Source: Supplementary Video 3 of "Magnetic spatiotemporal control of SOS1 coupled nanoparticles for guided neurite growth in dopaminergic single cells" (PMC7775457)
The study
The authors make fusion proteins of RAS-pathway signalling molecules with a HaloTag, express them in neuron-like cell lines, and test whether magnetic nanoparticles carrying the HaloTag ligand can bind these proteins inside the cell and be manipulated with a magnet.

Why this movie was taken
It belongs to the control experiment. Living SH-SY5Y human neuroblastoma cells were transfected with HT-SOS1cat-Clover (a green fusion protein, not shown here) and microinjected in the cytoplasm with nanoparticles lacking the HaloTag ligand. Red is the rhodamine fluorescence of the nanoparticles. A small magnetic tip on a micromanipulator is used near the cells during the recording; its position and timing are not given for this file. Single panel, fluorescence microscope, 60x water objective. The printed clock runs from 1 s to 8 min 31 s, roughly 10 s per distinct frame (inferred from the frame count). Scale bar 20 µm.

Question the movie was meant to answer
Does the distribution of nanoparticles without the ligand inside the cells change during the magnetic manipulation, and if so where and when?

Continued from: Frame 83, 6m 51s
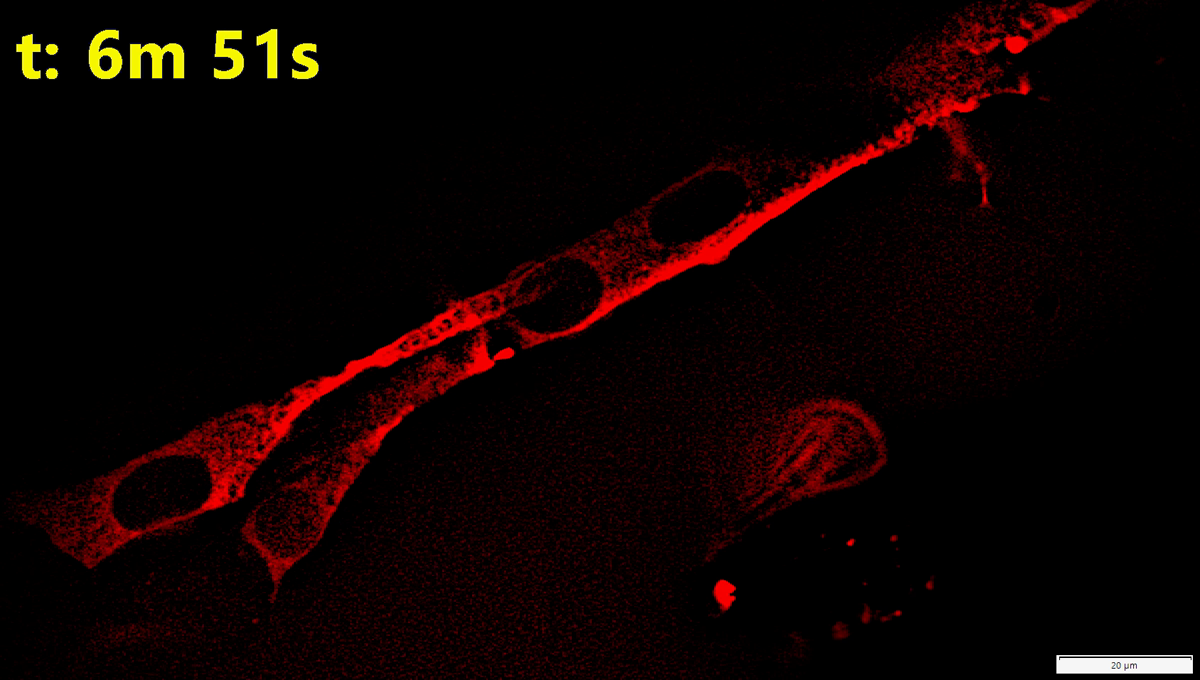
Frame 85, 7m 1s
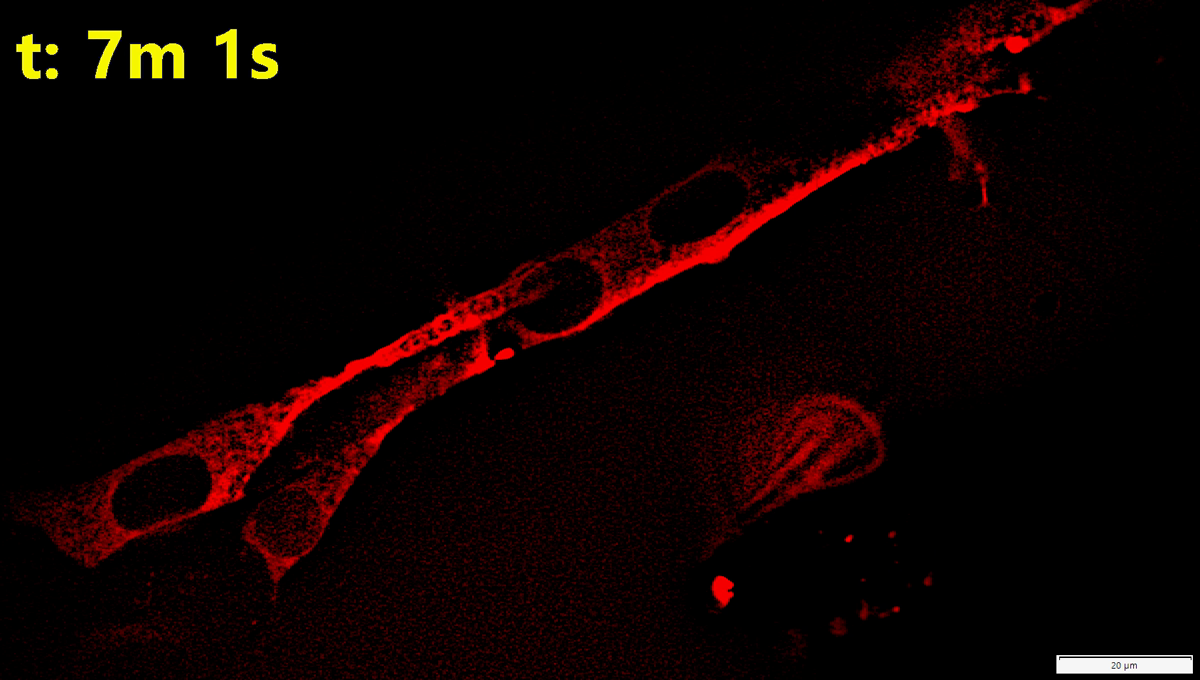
The upper cells are close to a steady state again, but the left forked cell's process is still advancing. Its particle-filled tongue brightens and reaches another micrometre or two over the neighbouring nucleus in these 10 s. The probable tip shifts by less than 1 µm, so the pull has hardly changed and this is a slow response still under way. Beside the uppermost nucleus the bulge keeps subsiding slightly, and the thread left at the far upper cell's spike stays in place, consistent with membrane that remains anchored.

Behind the tongue, the process's particle-rich cytoplasm surrounds a row of round dark compartments that hold their positions. These are probably vesicles or vacuoles that exclude the particles, leaving them only narrow channels of cytosol, which could slow their movement along the process.

The streaked round body on the tip brightens further, perhaps as it gathers particles from the medium.

At the junction, the bead now looks more separate from the lower cell's process, with a thin dark gap between them. It may be pinching off, but it has not moved away, and a slight focus change could open the same gap.

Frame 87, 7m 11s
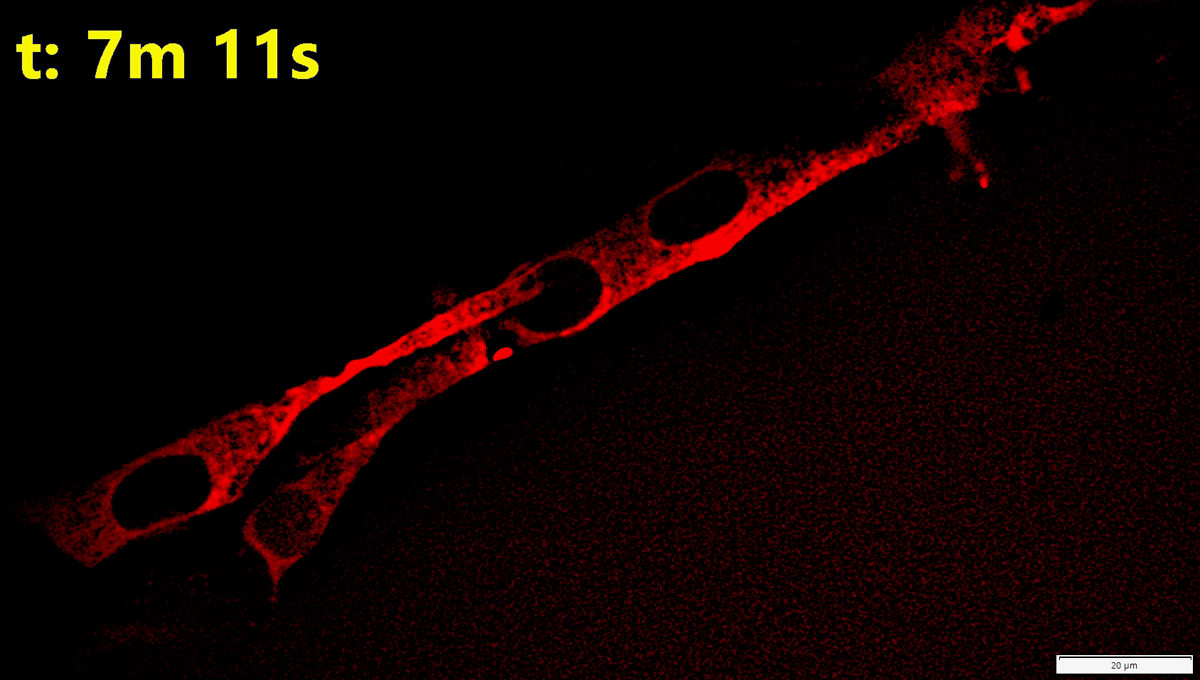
The particles begin to spread back as soon as the pull is released, the clearest evidence yet that they move freely in the cytosol. The probable tip, its clumps, the attached round body and the dark shadow in the medium all vanish together within 10 s, so the tip was withdrawn and took the captured material with it.

In the same step, the narrow bright edge of the process beyond the uppermost nucleus broadens into grainy cytoplasm and the far upper cell's interior refills. The outermost rim beside the uppermost nucleus loses nearly half its signal, although the opposite flank of that nucleus has not yet brightened. Short distances recover first, as diffusion predicts. The lower forked cell's packed outer edge and end band only begin to loosen. The coarser grain appears in empty medium too, so that part is an imaging change.

The left forked cell's tongue does not draw back: the process stays bright and still overlies the neighbouring nucleus.

The thread at the far cell's spike shortens by about 3 µm to a rounded end, like a stretched membrane tether recoiling once unloaded. The bulge beside the uppermost nucleus flattens only partly and the junction bead persists, so some particles are probably crowded, clustered or enclosed.

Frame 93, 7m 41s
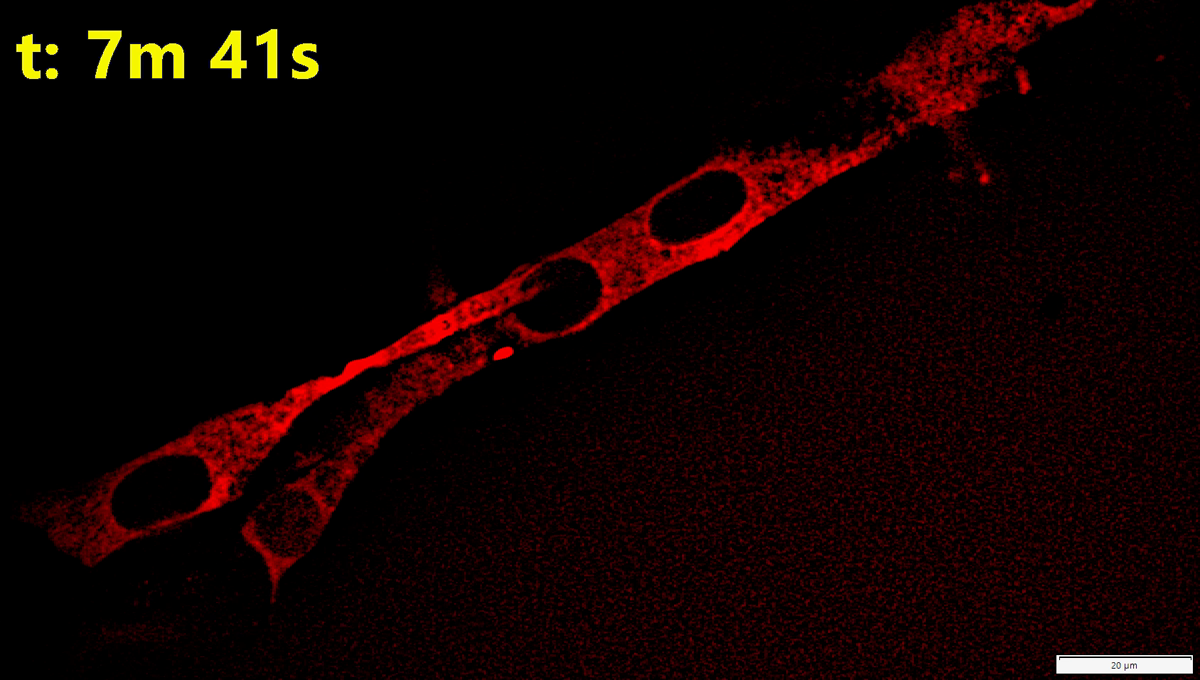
The nanoparticles keep spreading back across the upper cells, as expected for mobile particles no longer held by a field. Beside the uppermost nucleus, the packed tip-side band thins and its bulge largely flattens, while cytoplasm on the opposite side of the nucleus refills steadily, about halfway by 7 min 31 s and more than two thirds by 7 min 41 s. Crossing a cell 10 to 14 µm wide in about half a minute implies a diffusion coefficient of the order of 1 µm²/s, so most of these particles are not firmly anchored. Injected magnetoferritin particles in HeLa cells took about 3 min to relax after a similar tip was removed (PMC8471295), so this is fast. The bulge therefore held crowded particles, not enclosed ones.

The process toward the far upper cell dims and becomes patchy as that cell's body fills evenly, so particles probably drain from the narrow link into larger volumes. The spike's stalk also fades. In the lower forked cell, the band at the end border dissolves by 7 min 21 s and the outer edge fades, but cytoplasm beside the cleft barely refills. The left cell's process stays bright over the neighbouring nucleus. The junction bead stays compact while the cytoplasm beside it fades, which favours a membrane-enclosed or aggregated cluster.

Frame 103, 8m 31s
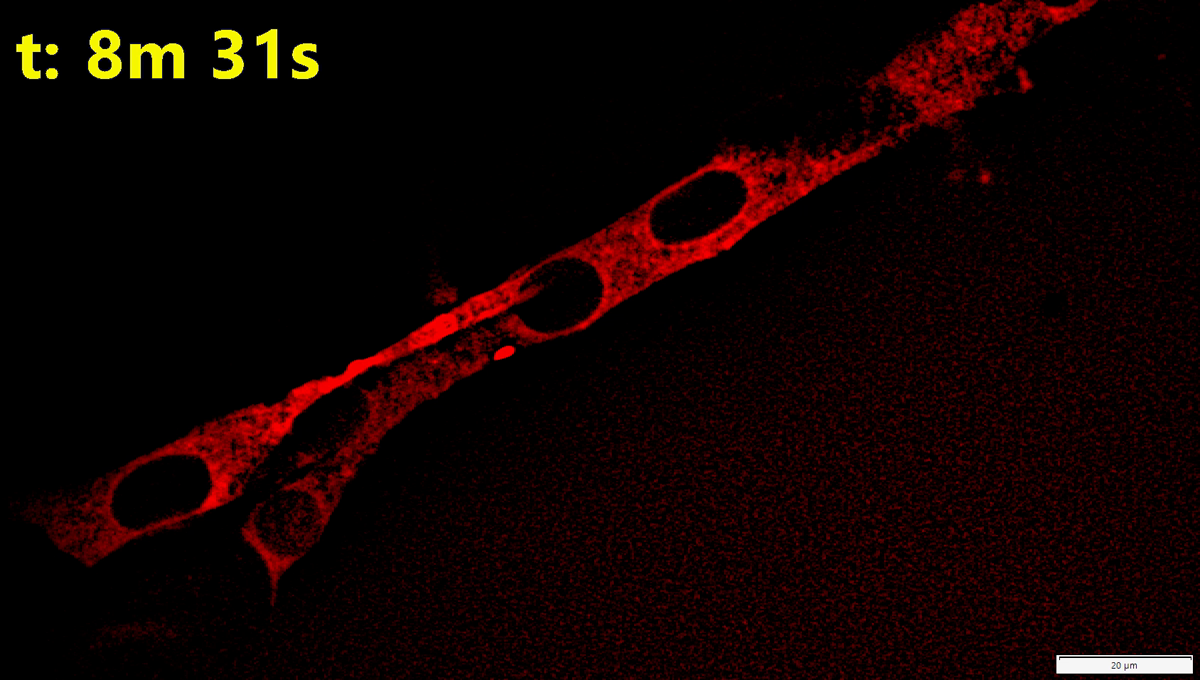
The nanoparticles have slowed in their spread back, leaving a residual bias in the upper cells. Beside the uppermost nucleus, what remained of the tip-side bulge flattens and the opposite flank levels off by about 8 min 11 s. The tip-side flank is still nearly twice as bright as the opposite one, compared with about 1.2 times at the start, so recovery is large but incomplete. Some particles may be trapped in the mesh, or the last of the gradient may simply need longer. The far upper cell stays evenly filled, and its link remains thin.

The forked cells recover least. In the lower one, the outer edge keeps fading and only a faint signal returns beside the cleft, outlining a dim oval, probably a nucleus with thin cytoplasm around it; the cell as a whole has lost about 30% of its starting signal. The left cell's process stays bright over its neighbour's nucleus, as if particles there were confined or the process had truly lengthened.

The junction bead stays compact, again favouring a cluster or an enclosed compartment. The spike's stalk fades further, leaving small spots that may be membrane remnants.

Overall, particles without the HaloTag ligand shifted toward the probable tip, and in the upper cells largely spread back after its withdrawal: they were pulled without needing that attachment.

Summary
SH-SY5Y cytoplasm behaves here as a crowded fluid: bare magnetic nanoparticles move through it, while nuclei and a fine mesh, probably organelles, exclude them. At 1 s the particles fill the cytoplasm without a one-sided cap. From about 41 s, and clearly by 1 min 51 s, they gather along one flank of the upper cells as a probable magnetic tip approaches on that side; its shadow enters the medium at 1 min 11 s. The bias holds until 7 min 1 s, probably as magnetic pull balances diffusion and crowding at the membrane. Two particle-loaded blebs on the far upper cell yield abruptly: the first flies toward the tip around 3 min 11 s and apparently sticks to it, the second empties around 6 min 1 s. The lower forked cell is biased the same way but less strongly. The left forked cell drains from its far end into its process, whose bright front advances several micrometres over a neighbouring nucleus between about 6 min and 7 min 11 s. Between 7 min 1 s and 7 min 11 s the tip leaves and the particles start spreading back. The upper cells recover with a time constant of roughly half a minute but keep a residual bias at 8 min 31 s; the forked cells stay redistributed.

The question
Yes, the distribution changes. Particles without the ligand accumulate along the tip-facing edge of the upper cells and their connecting process (compare 1 s with 2 min 31 s and 5 min 31 s), and along the outer edge and end border of the lower forked cell. They stay there through 7 min 1 s and largely spread back in the upper cells after the tip leaves. Beside the uppermost nucleus, tip-side signal goes from about 1.2 times the opposite side to more than 6 times, then back to about 1.9 times. Clover in the same cells, from the paired recording, neither builds up at that edge with the particles nor spreads back after release, so cell shape and focus are unlikely causes and the fusion protein is not visibly carried along. The left forked cell responds although it has almost no Clover. The tip's exact position is inferred, and the brightest edge saturates, so the peak bias is a lower limit.

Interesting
First, particle-loaded blebs crept outward, then left within about 10 s. The paired Clover image suggests the first moved about 5 µm in roughly one second, and a hazy body then appeared farther along the same line beside a tip that had not moved. The membrane may detach from cortical actin once load passes a threshold. Confidence is high that the first bleb detached, moderate about the mechanism. Membrane and actin markers, with a calibrated force, would test it.

Second, the left cell's process advanced over the next nucleus and did not draw back, while the lower forked cell ended about 30% dimmer although the upper cells regained their starting signal. The process may have been pulled out by packed particles, and the lower cell's particles may have leaked, passed to a neighbour or left the focal plane. Confidence is high about the pattern, low about the cause. Z-stacks with a cytosolic dye and membrane marker would separate these explanations.

Third, the junction bead stayed compact when other particles dispersed, and round dark compartments appeared in the left cell's process from about 5 min 31 s. Particles may be aggregated or enclosed in a vesicle, and the compartments may be stress vacuoles or organelles swept together. Confidence is low to moderate. Photobleaching recovery of the bead, endolysosomal markers and a no-magnet control would help.

